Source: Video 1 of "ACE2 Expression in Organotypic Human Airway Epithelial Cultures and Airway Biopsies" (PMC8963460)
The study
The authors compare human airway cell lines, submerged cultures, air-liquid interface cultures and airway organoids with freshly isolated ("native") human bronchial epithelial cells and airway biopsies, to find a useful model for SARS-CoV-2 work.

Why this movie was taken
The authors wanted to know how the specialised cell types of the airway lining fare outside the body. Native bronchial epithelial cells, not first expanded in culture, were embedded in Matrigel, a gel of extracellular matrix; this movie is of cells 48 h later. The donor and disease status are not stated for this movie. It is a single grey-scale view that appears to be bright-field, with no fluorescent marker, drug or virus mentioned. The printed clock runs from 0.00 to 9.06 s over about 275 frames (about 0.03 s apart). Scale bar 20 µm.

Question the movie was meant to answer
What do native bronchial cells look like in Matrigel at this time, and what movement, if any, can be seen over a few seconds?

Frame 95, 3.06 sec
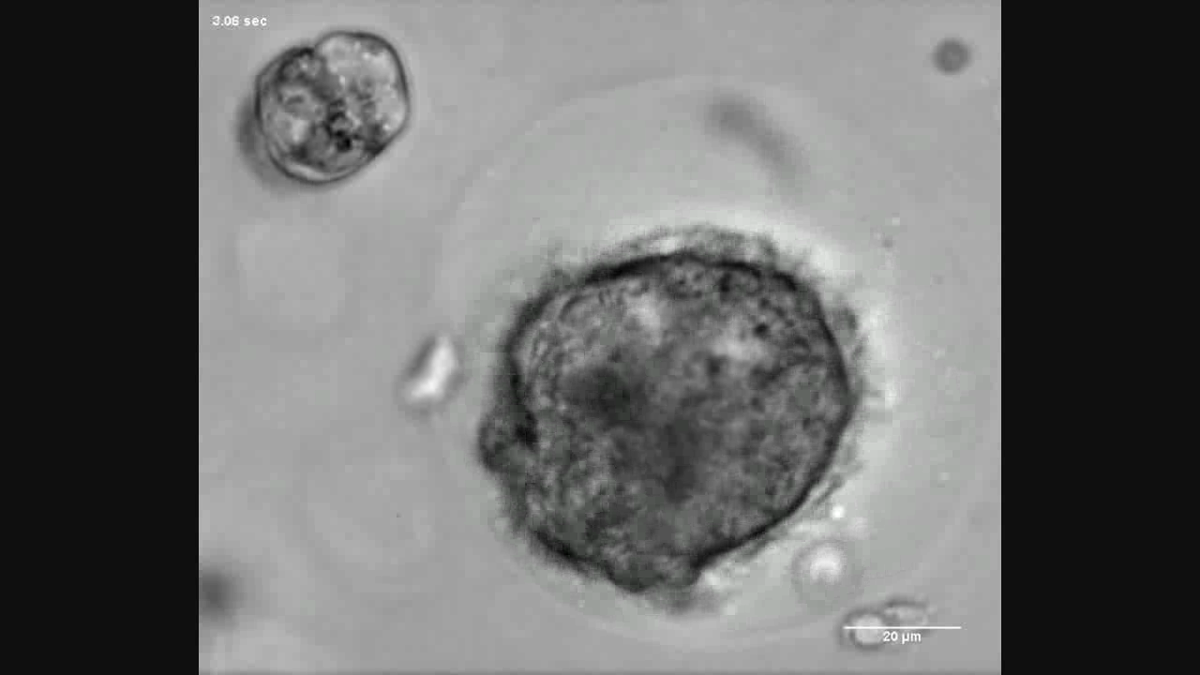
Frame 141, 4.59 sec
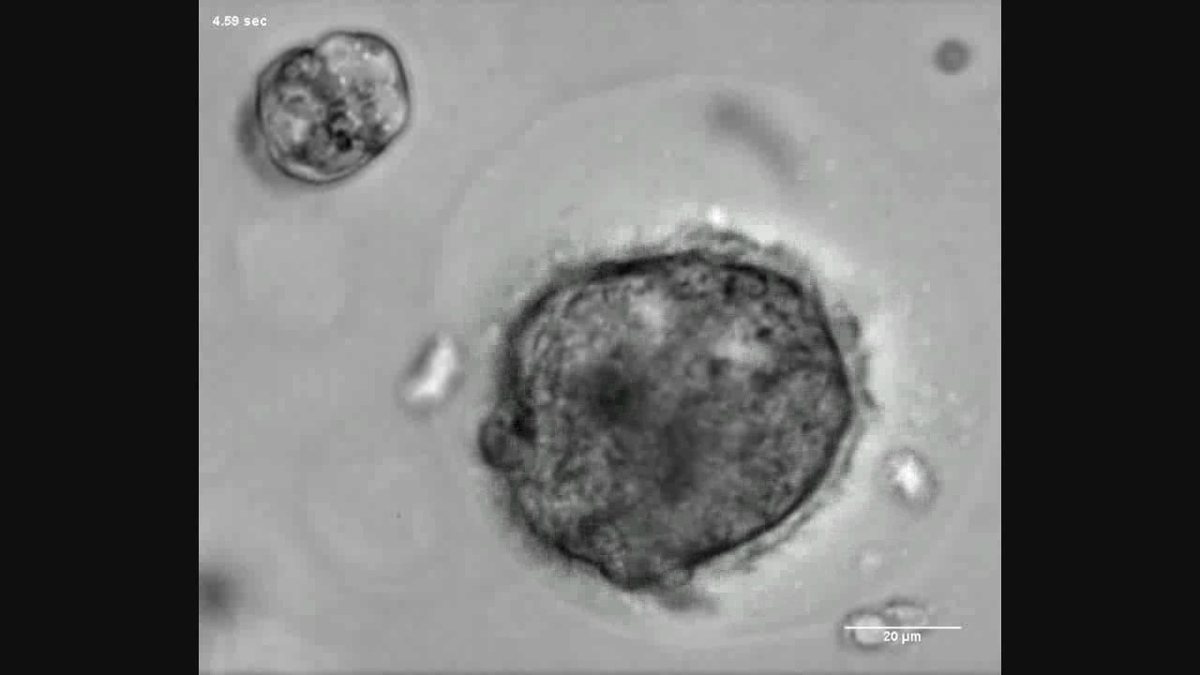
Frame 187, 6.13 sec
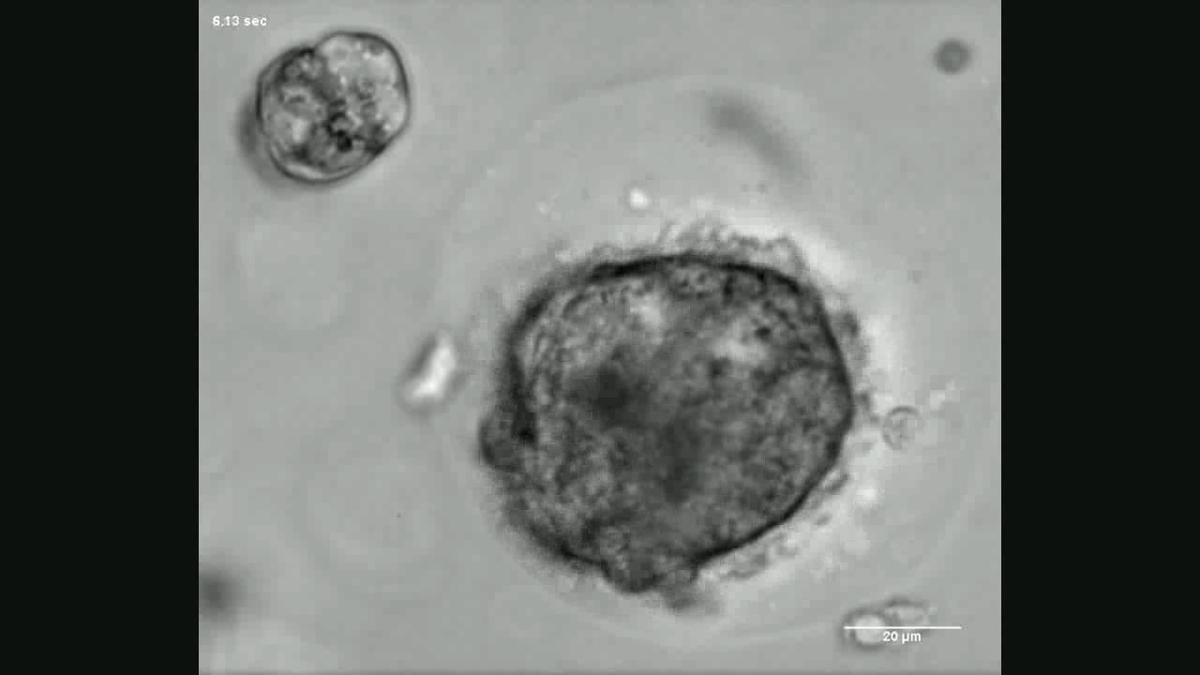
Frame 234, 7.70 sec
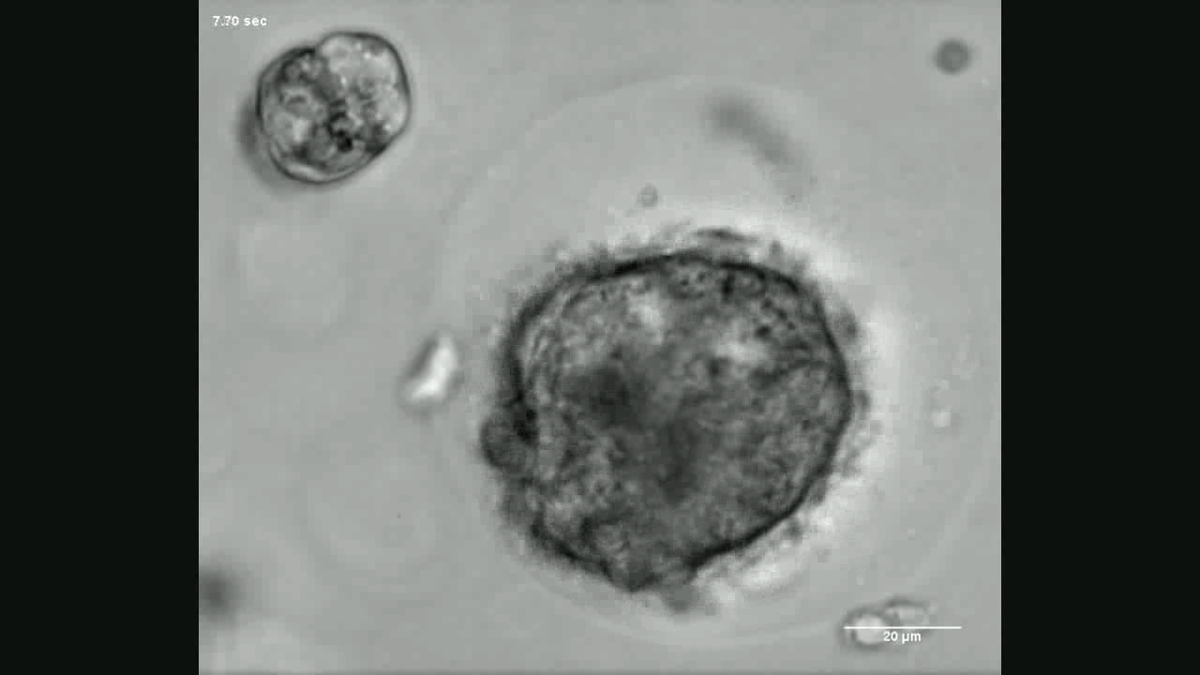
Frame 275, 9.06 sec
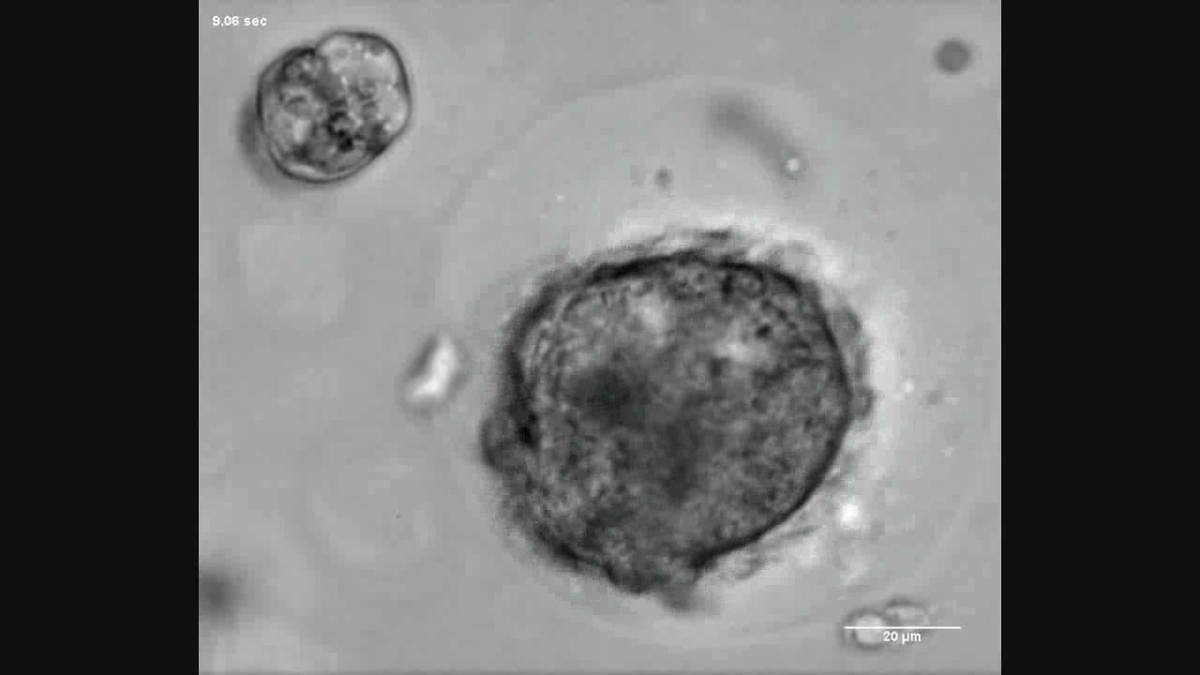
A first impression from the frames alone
Upper and right-flank ciliary patches may pump toward each other, with an outward stream where they meet. Seen: the particle above the cluster moves toward the right flank when close to the cilia (notes 8, 9). The 7 µm sphere makes its fastest recorded runs up the right flank toward the same shoulder, about 50 and 100 µm/s, against about 29 µm/s averaged over its long descent at 6.3-7.7 s. Near that shoulder, a particle moves away from the cluster in frames 102-118. A second dark particle rises roughly 10 µm outward in frames 251-267, then nearly stops. Inference: if both fast legs lie in the driven layer next to the cilia, the patches push in opposite senses round the cluster. They would collide at the shoulder and send fluid outward. That would explain paired eddies, the lack of one circulation round the cluster, and partial torque cancellation without a tether. The weak point is depth: the sphere's two legs lie at different focal planes, so its upward leg may not be the one nearest the cilia.

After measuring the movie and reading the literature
Fluid beside beating airway cilia swirls both ways
Around one clump of human airway cells in gel, a few particles near the cilia move clockwise on top and more move counter-clockwise up the right side, turning outward at two separate places instead of in one jet, but counts closest to the cilia are mixed and the cause is untested.

The limits come first. Particle depth, the test this claim most needs, cannot be measured here, and counts nearest the cilia do not support opposing patches. At 4-7 µm most right-flank tracks go clockwise and most upper tracks counter-clockwise, opposite to the claim, though cilia tips contaminate that band. A second count gave 2 of 10 clockwise on the upper side. A blind search for fast runs gave 0 of 2 clockwise above, but also missed a clear known run there.

What is seen is a recirculating flow with two senses. On the right flank 10 of 13 fast runs go counter-clockwise; a separate count gives 9 of 15 at 8-11 µm, with clockwise return in 17 of 21 farther out. Above the cluster 4 of 5 tracks at 8-11 µm go clockwise. Selected examples are clear: one particle climbs the flank at 34-63 µm/s and turns outward near 3 degrees; another moves clockwise above and turns outward at 60-63 degrees (visible in 7, 9 and 3). Some counts include the same particle more than once.

The single shoulder stream is not confirmed. Outward runs are 6 of 6 at 0-15 degrees and 4 of 5 at 60-115, but 2 of 6 between. Between them, bright-looking particles go inward (20 of 21) and dark-looking ones outward (11 of 11). Particles switch contrast between legs, so I infer, without a test, that fluid turns over through the focal plane. A faint ring suggests a fluid pocket in the gel.

The beating wave also reverses near the two outward sites, but the data are noisy, one bin disagrees and the match was noticed afterwards. Whether cilia at the rim differ in beat direction, or cilia out of focus drive the rolls, is unresolved. Torque cancellation is untested. This is one cluster; particles in the other movies were not tracked.

The source paper reports only spheroid formation and beating; Figures 1, 4, S1 and S2 show no flow. The nearest paper opened shows swirls of both senses over locally aligned cilia in flat bronchial cultures. Rolls round a freshly isolated cluster in gel are what is left as new, after a short search. Beads imaged in fast volumes and basal-foot orientation would settle it.

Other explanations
1. Rolls driven by cilia above or below focus, so in-plane sense does not report rim polarity: for, leg direction goes with contrast and nearest-rim counts are mixed; against, individual runs at 5-8 µm are fast. About 30%.
2. One collision jet at the shoulder (first reader): for, dark tracks at 15-60 degrees are 11 of 11 outward; against, bright 20 of 21 inward, radial runs there 2 of 6 outward against 6 of 6 and 4 of 5 at the two other sites. About 15%.
3. One polarity with return flow forced by the pocket wall: for, a ring is visible, and a closed pocket must have return flow (established); against, seeded runs of opposite sense at similar projected distance. About 15%.
4. Artefact: cilia-tip tracks do contaminate 4-7 µm bands; main runs are visible by eye (2, 3, 7, 9) and shuffling gave 0 tracks. Below 5% for the main runs.
Rivals 1 and 3 overlap.

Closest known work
Nearest: PMC7242329 (passages opened): human bronchial cultures and a model with both CW and CCW swirls, matching beat direction, and only small recirculations in watery fluid. Same: neighbouring opposite circulations. Differs: flat culture, mucus, in-plane. Left as new: opposite rolls with two outward sites round a freshly isolated cluster in gel, 1 cluster.
PMC5364668 (passages opened): brush-derived nasal spheroids with outward cilia, some not rotating; surrounding flow not mapped in passages read.
PMC10811512 (passages opened): cancelling forces suggested for evenly ciliated human airway bots; judged from motility.
PMC4720023 (passages opened): beads at 7-10 µm/s on flat culture with incomplete unidirectional flow.
PMC11870595 (opened, keyword search no match): abstract reports a mosaic of microflows in brain ventricles.
PMC7616087, PMC12779159: not opened, abstracts only.

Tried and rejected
Automatic all-particle linking missed fast runs and caught cilia tips near the rim. The seeded follower (23) slipped onto cilia for the sphere after about frame 200 and failed for three small particles; those were redone from hand-read positions (30), so they are chosen examples. The blind run search (39) works on the right flank but missed the known upper run. The blind 2D count (40) caught that run (frames 240-252). Kymographs (6) agree with alternating sphere legs. Counts may repeat one particle; the sphere contributes several right-flank runs. Torque and basal-foot direction cannot be measured here.

